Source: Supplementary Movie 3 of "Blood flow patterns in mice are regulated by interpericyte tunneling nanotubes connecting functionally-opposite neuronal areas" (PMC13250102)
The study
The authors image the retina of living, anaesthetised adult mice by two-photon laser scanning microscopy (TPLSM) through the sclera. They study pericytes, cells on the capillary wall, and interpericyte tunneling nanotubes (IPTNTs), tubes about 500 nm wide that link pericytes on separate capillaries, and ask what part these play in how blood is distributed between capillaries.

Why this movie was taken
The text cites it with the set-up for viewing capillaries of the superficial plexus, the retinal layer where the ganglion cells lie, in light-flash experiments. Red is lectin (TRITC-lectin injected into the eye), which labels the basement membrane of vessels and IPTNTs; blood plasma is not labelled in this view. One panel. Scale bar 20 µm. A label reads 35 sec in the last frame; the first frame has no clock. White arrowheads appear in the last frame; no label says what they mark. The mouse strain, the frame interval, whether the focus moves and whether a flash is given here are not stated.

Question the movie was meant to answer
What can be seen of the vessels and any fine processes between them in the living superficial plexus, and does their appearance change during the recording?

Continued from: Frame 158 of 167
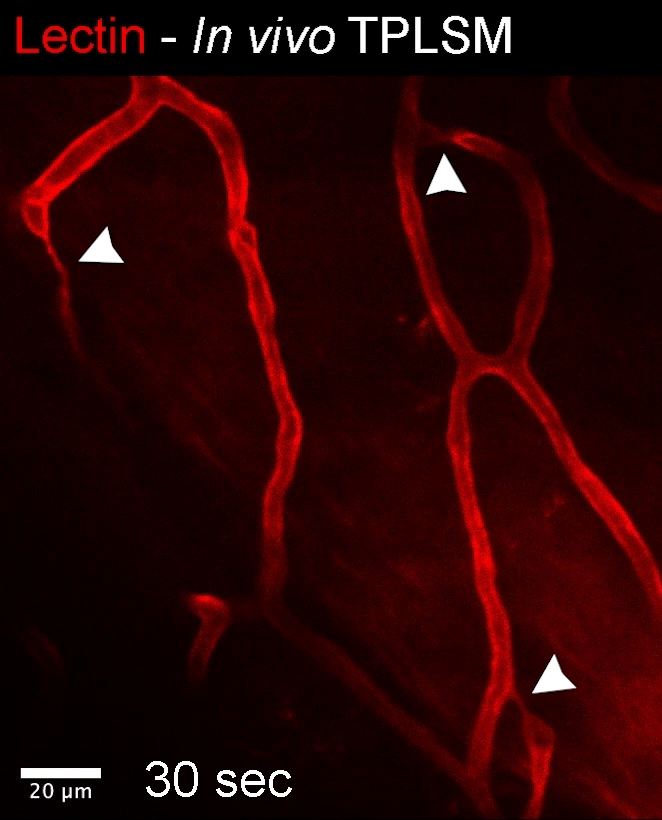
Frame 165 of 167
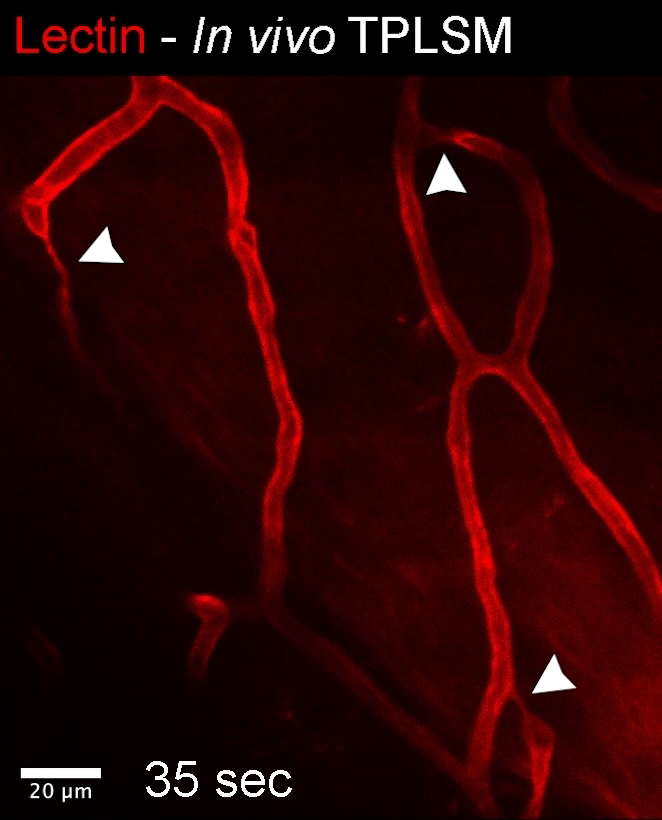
The capillary bed and the three candidate bridges did not visibly change as the clock moved from 30 to 35 sec. The lectin-lined walls, the branch point where the long capillary meets the oblique vessel and even the weak background match the previous view, so this is the same held image with only the clock advancing. It gives no new test of pericyte tone.

The movie therefore works mainly as an anatomical record. Across its five distinct views, capillaries of steady layout persist, along with a thin process leaving a lectin-outlined pocket and a strand reaching its neighbour from a similar cone. Both suit IPTNTs. In human macula, regressed capillaries averaged about 3.9 µm wide against 1.0 µm for IPTNTs (PMC11572754), and the far-left process is apparently only about 2 µm at its neck even with optical blur, but a thin empty sleeve cannot be excluded. The link at the top of the loop repeats the triangular base yet remains the least certain, since it could be a capillary out of focus. Lectin shows no pericyte signalling, flow or clear calibre response, and no flash is marked, so how any bridge distributes blood is untested here.

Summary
The superficial plexus supplies the ganglion cell layer. Its capillaries are about 4.5–7.5 µm across the outer walls, and lectin outlines the basement membrane shared by endothelium and pericytes. In other work, pericytes adjust capillary calibre and IPTNTs couple pericytes on separate capillaries, with opposite diameter changes after light (PMC12321763).

From 0 to 35 sec the capillaries keep the same layout, with no calibre change that can be separated from focus; the central capillary stays at about 4.5 µm. Two fine processes persist: one leaves a lectin-outlined pocket at the far-left junction and can be followed for about 40 µm, and a strand of roughly 10 µm joins the central capillary to its neighbour. A third candidate, at the top of the loop, is visible earlier but marked only at 25 sec.

The recording is five separate views, each held for 33 or 34 frames, with the view changing while the clock reads 0, 10, 15 and 25 sec. Walls move by up to about 1.7 µm and sharpen, the cone beside the ring and the triangular base at the loop become clearer, and the far-left process gains contrast but not length. These changes fit drift or refocusing, not growth. Nothing within a held view tests pericyte tone or bridge stability.

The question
Partly answered. Lectin shows open capillaries with paired walls, a strand reaching two vessels (frames 58, 89 and 128), a beaded process followed toward, but not onto, the long capillary (128 and 165), and a triangular base with a thin neck closing the loop (135 and 165). Their appearance changes only modestly across the five views, in a way focus explains, and no process is seen forming or retracting.

The movie shows that such fine processes can be seen in the living retina. The authors' Supplementary Movie 1 labels as an IPTNT a structure of the same shape, a thin process with a triangular base on one capillary, so the arrowheads probably mark IPTNTs. This movie does not prove it, because thin empty sleeves or out-of-focus capillaries remain possible. Flow, pericyte signalling and any flash response are not tested.

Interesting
First, all three candidates carry a lectin-outlined triangle at one end: the far-left pocket, the cone on the ring-shaped vessel and the base on the loop's inner limb. A further pocket sits on the long capillary. They may be ensheathed pericyte somata, from which IPTNTs arise; triangular "delta" somata at the foot of such bridges are known, though whether bridges signal or are remnants of regression is debated (PMC12321763). Moderate confidence. An NG2 or PDGFRβ reporter with a nuclear dye would tell.

Second, the loop's outer limb tapers to a tip joined to the inner limb only by that base and neck (frame 165). If the neck carries no blood and there is no other outlet, the limb would be a dead end, perhaps a regressing capillary. Low confidence, since a turn out of focus would look similar. A z-stack with labelled plasma, repeated over days, would test it.

Third, the far-left process carries a small bead (frame 128). It could be an organelle swelling within a tube, or debris in a sleeve. Low confidence. Pericyte-targeted mitochondrial and calcium reporters, followed by electron microscopy of the same process, would distinguish them.

